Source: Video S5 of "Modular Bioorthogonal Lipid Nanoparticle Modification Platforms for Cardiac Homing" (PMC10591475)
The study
The authors build a two-part protein coat for lipid nanoparticles (LNPs). One part, a surfactant-wrapped supercharged GFP fused to SpyCatcher, is designed to anchor in the LNP membrane. The other, mCherry fused to SpyTag and the fibronectin-binding bacterial protein CshA, is meant to direct LNPs to the heart. They test coated LNPs in cultured myoblasts and in living zebrafish larvae.

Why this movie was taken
It is part of the live test in 2-day-old larvae, where the heart, dorsal aorta and caudal vein plexus were filmed after different injections. Here the heart is filmed after injection of about 2 nL (roughly 3 × 10^6) LNPs carrying the complete coat (1:2-LNPs) into the duct of Cuvier. Green is GFP (anchor part) and red is mCherry (CshA part); overlap looks yellow. Single-panel confocal laser scanning view; printed clock 0 to 30.30 s; scale bar 50 µm.

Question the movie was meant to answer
Where in the heart region do the green and red signals appear, do they coincide, and do they change during filming?

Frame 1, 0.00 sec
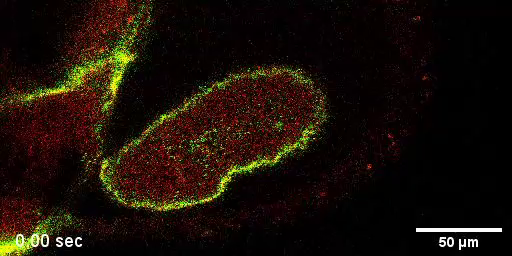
The system is the beating heart of a 2-day-old zebrafish larva, by this age a looped, two-chambered tube of endocardium, cardiac jelly and thin myocardium in a fluid-filled pericardial cavity. The duct of Cuvier returns venous blood to its inflow, so injected LNPs reach the heart almost at once and meet its lining on every pass. CshA should bind fibronectin, a matrix protein of the developing heart, while the GFP anchor should hold CshA on the particle. The movie tests whether both parts stay at the heart together.

The coat proteins already line the heart: GFP and mCherry coincide in a thin, nearly continuous rim around an elongated chamber about 140 µm long, and along tissue borders beside it. The rim is the outermost labelled layer and directly meets dark pericardial fluid. This favours myocardium or matrix beside it over the innermost endocardium, although a thin section cannot prove the layer, and overlap does not prove intact particles. The lumen carries diffuse, mostly mCherry signal, probably CshA part circulating with little anchor beside it; a heart in the same study that shows only GFP has a nearly dark lumen in the mCherry channel, so tissue background is unlikely to supply most of it. A GFP-richer speckled patch inside could be blood cells, particles, inner lining or wall grazed by the section. The pericardial space is nearly dark, so little signal has leaked there. The notch in the wall may be a chamber junction or a contraction fold; later frames should tell.

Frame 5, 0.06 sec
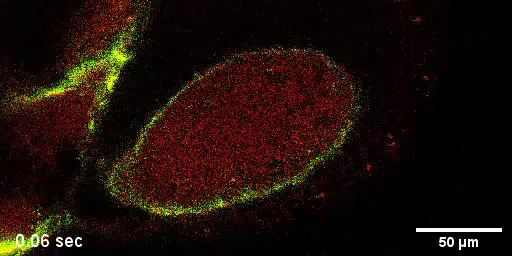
The chamber is filling: its wall relaxes and incoming blood stretches it from about 140 to 160 µm long and from roughly 65 to nearly 90 µm wide, with most of the outward movement at the free end, which advances about 20 µm, and along the side that carried the notch. That indentation has smoothed out, so it was probably a fold of the partly contracted wall rather than a fixed chamber junction.

GFP and mCherry travel together with the wall, as expected if both are held on it. The rim looks thinner and dimmer, probably because the same bound protein is spread over a longer wall, though motion or a shifted section could contribute; the bright neighbouring tissue border argues against general bleaching or release within this step.

The lumen now shows more even, slightly stronger mCherry, consistent with coat protein in the entering blood. The GFP-richer patch has vanished, which fits tissue brought into the section during contraction, or blood cells washed away, better than a fixed deposit.

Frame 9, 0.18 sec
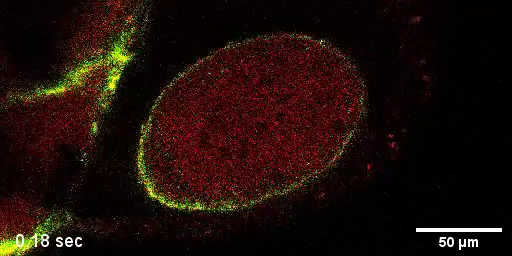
The chamber passes its fullest point and starts to contract from its tapered end. At 0.12 s it is largest, about 170 by 100 µm, with the tapered end still close to the neighbouring tissue. By 0.18 s that end has pulled back by nearly 20 µm and become blunt, leaving an almost smooth oval about 145 µm long and just under 100 µm wide. The section has already lost about a tenth of its area while the free end has moved only several micrometres, so the muscle at the tapered end probably shortens first and pushes blood toward the free end. A tilt of the moving heart through the section could add to the pull-back.

GFP and mCherry still move together with the wall. The rim is thin along the stretched free side and brighter around the withdrawn end, supporting the idea that wall strain, rather than binding or loss, sets its local brightness within a beat. The mCherry-dominated lumen and the labelled neighbouring border are essentially unchanged, with no visible release of coat protein.

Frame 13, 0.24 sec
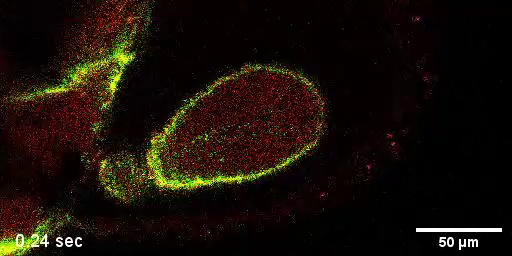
The contraction that began at the tapered end has now reached the free end. The main body is down to about 115 by 60 µm, having lost nearly half its area in section within 0.06 s; the free end moves in by more than 20 µm while the tapered wall, already drawn in at 0.18 s, barely shifts. This order, tapered end first and free end last, suggests that blood is driven toward the free end and out through an opening that this plane does not show. Just beyond the tapered wall, a small labelled compartment about 25 to 30 µm across has appeared, where the tapered end lay while the chamber was filling. It is therefore probably the same segment or the inflow neck reopening, though it could be a neighbouring part tilted into the section; no flow through a junction is visible.

The coincident GFP and mCherry rim thickens and brightens as the wall shortens, strengthening the strain explanation: the same coat protein is packed into less wall. The mostly mCherry lumen signal dims. Emptying alone would not dilute a dissolved label, so wall or cardiac jelly probably fills more of the section as blood leaves. GFP-richer speckles return inside the smaller chamber, again favouring tissue drawn into the section over drifting particles. The neighbouring borders stay in place and keep their label.

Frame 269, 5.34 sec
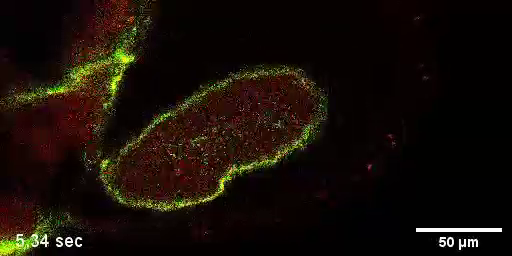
The coat stays on the heart wall while the heart keeps its rhythm: the chamber repeats filling, rounding and contraction about every 0.28 s, some 18 beats since 0.24 s. It has just contracted again and is starting to refill, about 140 µm long and narrow, much as at 0.00 s.

The notch looks the same as at 0.00 s because the beat has been caught at the same moment. At slightly different moments it sits elsewhere: nearer the tapered end just after contraction, and as buckles closer to the free end once refilling is under way. It is therefore probably a moving border between relaxed and still-contracted muscle, not a fixed fold or a constriction between segments. As the body narrows, the tapered end extends back to the neighbouring tissue, where the small compartment lay at 0.24 s, so that compartment is probably part of this segment or its neck, though tilt remains possible.

GFP and mCherry still coincide along the wall and neighbouring borders, and at matching moments both have faded by only a few percent, which suggests firm retention against flow and strain. The luminal mCherry dims with each contraction, and speckles return in a similar spot, favouring heart tissue over drifting particles.

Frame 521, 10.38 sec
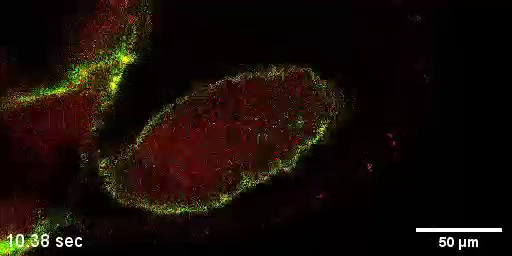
The heart keeps beating and the coat stays on its wall: after about 5 s, some 18 more beats, the chamber passes through the same shapes. It emptied by 10.32 s and is already refilling, with the notch flattening out and the wall lengthening to about 150 µm.

The sequence again marks the tapered end as the probable inflow. That end pulls in first while the free end is still swollen, and it reopens as the small compartment while the body is smallest. The mCherry lumen signal also returns there first, leaving the free end darker and speckled. This fits a wave of contraction and then relaxation travelling from the inflow, although tilt could mimic it and no outlet lies in this plane.

The dimmer rim at this moment mostly reflects stretch and motion, but a slow fading is also under way. At matching moments over the last 5 s, the contracted rim has lost about 5% of its GFP and 10% of its mCherry signal compared with the first second. The motionless neighbouring border has lost at least as much, while the blood-filled lumen is almost unchanged. Bleaching of protein that stays in place is therefore more likely than shedding from the beating wall. GFP and mCherry remain coincident.

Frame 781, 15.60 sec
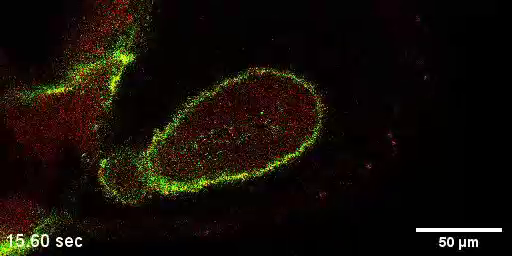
The heart holds its rhythm and the coat stays put: after about 19 more beats, the chamber passes through the same shapes, filling over roughly 0.15 s and contracting over about 0.1 s, with the steepest collapse within a single 0.06 s step. It is now near its smallest, with the small compartment open again beyond its tapered end, as at 0.24 s.

That compartment lies where the tapered end sits during filling, which strengthens the idea that it is the inflow segment relaxing first. The notch seen partway along the wall early in each refill fits the same idea, as the border between muscle that has relaxed and muscle still contracted, though tilt could still contribute.

GFP and mCherry still coincide in the wall and neighbouring borders over some 56 beats, so binding appears stable, but both continue to fade. Between 10 and 15 s the contracted rim is about 8% dimmer in GFP and 15% dimmer in mCherry than in the first second, and the motionless border has faded a little more, again pointing to bleaching in place. The mCherry-rich lumen signal recovers almost fully on each filling, as a pool renewed by circulating blood would, but its molecular form remains unknown.

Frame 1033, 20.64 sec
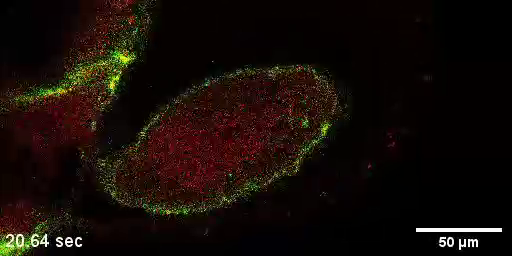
The heart keeps its rhythm and the coat stays on the wall through about 18 more beats. The chamber has just emptied and is now refilling, about 150 µm long, much as at 10.38 s.

Refilling is uneven along the chamber. The tapered end is already broad, with mCherry-rich blood space behind it, while the free end stays darker and speckled. The wall there is buckled and keeps a bright patch of GFP and mCherry. This supports relaxation starting at the inflow side and reaching the free end last, with the bright patch probably wall not yet stretched, though tilt could contribute.

The still-contracted part is dimmer in mCherry than the blood, about as dim as a margin that lies between the rim and the blood when the chamber is full. Probably the same tissue fills both places: cardiac jelly, which in other embryonic hearts thickens during contraction and helps close the lumen (PMC6463132). Wall from above and below entering the section could contribute.

GFP and mCherry still coincide in the wall. Between 15 and 20 s the contracted rim is about 12% dimmer in GFP and 19% in mCherry than in the first second, while the motionless border has lost about 19% and 25%, so fading in place, probably bleaching, explains the change better than shedding.

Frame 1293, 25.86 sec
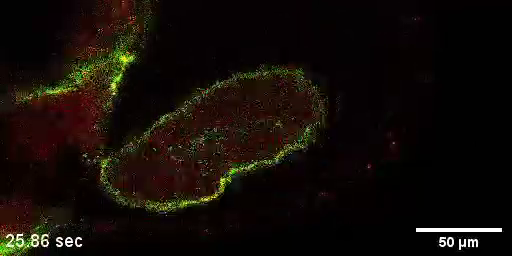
The heart keeps its rhythm and its coat through about 19 more beats. This beat gives the clearest support yet for a contraction wave running from the tapered end to the free end. The full oval first tightens at its tapered end, where the wall packs into a thick, bright crescent, while the free end still holds mCherry-rich blood. By 25.86 s the tapered end has reopened and the free end has narrowed, with the notch between them.

The GFP-richer speckles shift the same way, from the tapered end to mid-chamber within this beat, and lie near the free end early in refilling. Over many beats they return to the same places as streaks along the chamber, so they belong to heart tissue rather than drifting particles. They are probably shortened wall grazed by the section, or the inner lining brought together as the lumen empties. The wave would suit an atrium activated from its inflow. In another heart of this study, viewed from a similar side, the tapered end opens into a blood-filled space and also tightens first, although this chamber's identity remains unproven.

GFP and mCherry still coincide in the wall but are dimmer than in early contractions, by about 16% and 24% in the last 5 s. Mostly mCherry signal in the contracted interior has dropped by a similar amount, whereas the blood at full filling has lost only about 5%. Protein held in the tissue probably bleaches, while flow renews the protein in the blood.

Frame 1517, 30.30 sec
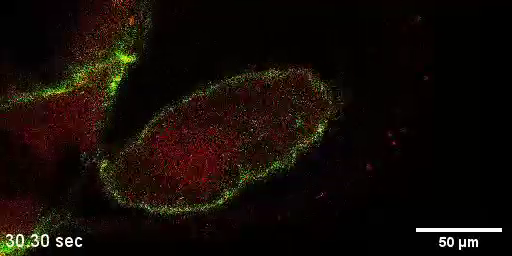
The heart completes another matching beat, so both coat parts have stayed on its wall through about 109 beats at a period near 0.28 s. After the full oval tightens from its tapered inflow side and shrinks by 30.24 s, the chamber is refilling again. The mCherry-rich blood returns first to the tapered half, while the free end is still narrow and darker, supporting relaxation that starts at the inflow. The wall notch is already shallower than at 25.86 s.

The returning mCherry pool occupies the middle of the tapered half, with a darker margin separating it from the GFP and mCherry rim. The margin persists in the full chamber, where it is roughly 8 to 15 µm wide, so incomplete mixing of incoming blood is not enough to explain it. It probably contains cardiac jelly and the inner lining, which would place the rim at or near myocardium, although an oblique section could widen the gap. Its mCherry level has fallen from about 87% of the blood's in the first 3 s to 70% in the last 10 s, so much of this signal probably belongs to protein held in the tissue, with some blur from the wall.

The rim is dimmer than at 25.86 s but was bright at 30.24 s, so most of this step is stretch and motion. At matching moments it has also faded slowly, by about 18% in GFP and 27% in mCherry since the first second, no more than the motionless border. The overlap shows both proteins staying together at the wall, but not whether intact LNPs hold them there.

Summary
The beating heart pushes blood carrying coat protein past its wall on every cycle, while labelled protein stays on the wall. At 0.00 s, GFP and mCherry already line one chamber, so their arrival was not filmed. The chamber swells from about 140 µm long to its fullest, about 170 by 100 µm, at 0.12 s, draws in its tapered end by 0.18 s and shrinks sharply by 0.24 s. The same cycle recurs throughout, every 0.277 s, for about 109 beats. That is about 216 beats per minute on the printed clock, faster than the 137 ± 8 reported at 48 hours elsewhere (PMC13262856), so the larva may be warm or stimulated, or the clock may run fast.

The rim thins and dims as the wall stretches, then thickens and brightens as it shortens, probably because the same bound protein is spread out or packed together, with a contribution from motion. Contraction runs from the tapered end to the free end, and blood returns to the tapered end first, so this is probably the inflow and the chamber probably the atrium. Another heart of the study, viewed from a similar side, has its tapered end open to a blood-filled space and tightens from there. Tilt could still contribute. When the chamber is contracted, its interior matches the dim margin between rim and blood, as if cardiac jelly and inner lining fill the section while blood leaves.

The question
GFP and mCherry coincide mainly in the outer rim of the chamber and along neighbouring tissue borders. The lumen and adjoining tissue spaces are mostly mCherry, while GFP-richer streaks recur inside the contracted chamber. The pericardial space stays nearly dark. Both wall signals change within each beat (0.00, 0.12, 0.18 and 0.24 s). They also fade slowly: between the first second and the last 5 s, at matching contraction, the rim loses about 18% of its GFP and 27% of its mCherry signal. The motionless border loses 26% and 32%, but blood in the full chamber only about 6% of its mCherry. Bleaching of protein held in place, with blood renewed by flow, explains this better than shedding from the wall, though slow loss is not excluded. The movie answers location and coincidence clearly, and change partly, because it covers only 30 s in one plane. Alone, it shows neither intact LNPs nor CshA-dependent homing; that needs LNP and control-injection comparisons.

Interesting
First, the lumen is richer in mCherry than the wall. A heart in the study with only GFP signal has a nearly dark lumen in the mCherry channel, so most of this signal is probably injected protein in plasma, perhaps CshA part without its GFP anchor. Confidence is good for the imbalance, moderate for plasma protein and low for its form. Single-protein injections, a lipid dye and gel analysis of recovered blood would help.

Second, a margin roughly 8 to 15 µm wide separates blood from rim in the full chamber, and its mCherry fades relative to blood, from about 87% to 70% of the blood level. The coat may have crossed the endocardium into jelly or reached myocardium, but wall blur or oblique sectioning could contribute. Confidence is moderate for a tissue layer and low for which layer binds the coat. Endocardial and myocardial reporters, fibronectin staining and z-stacks in stopped hearts would locate it; bleaching one patch of wall would test whether its protein exchanges with blood.

Third, small mCherry-dominated spots hold steady positions beyond the pericardial space and also fade. They could be autofluorescence or protein taken up by cells; in acidic lysosomes GFP dims while mCherry survives. Confidence is good that they are fixed and low for uptake. Uninjected controls, spectral imaging and a lysosome marker would test this.

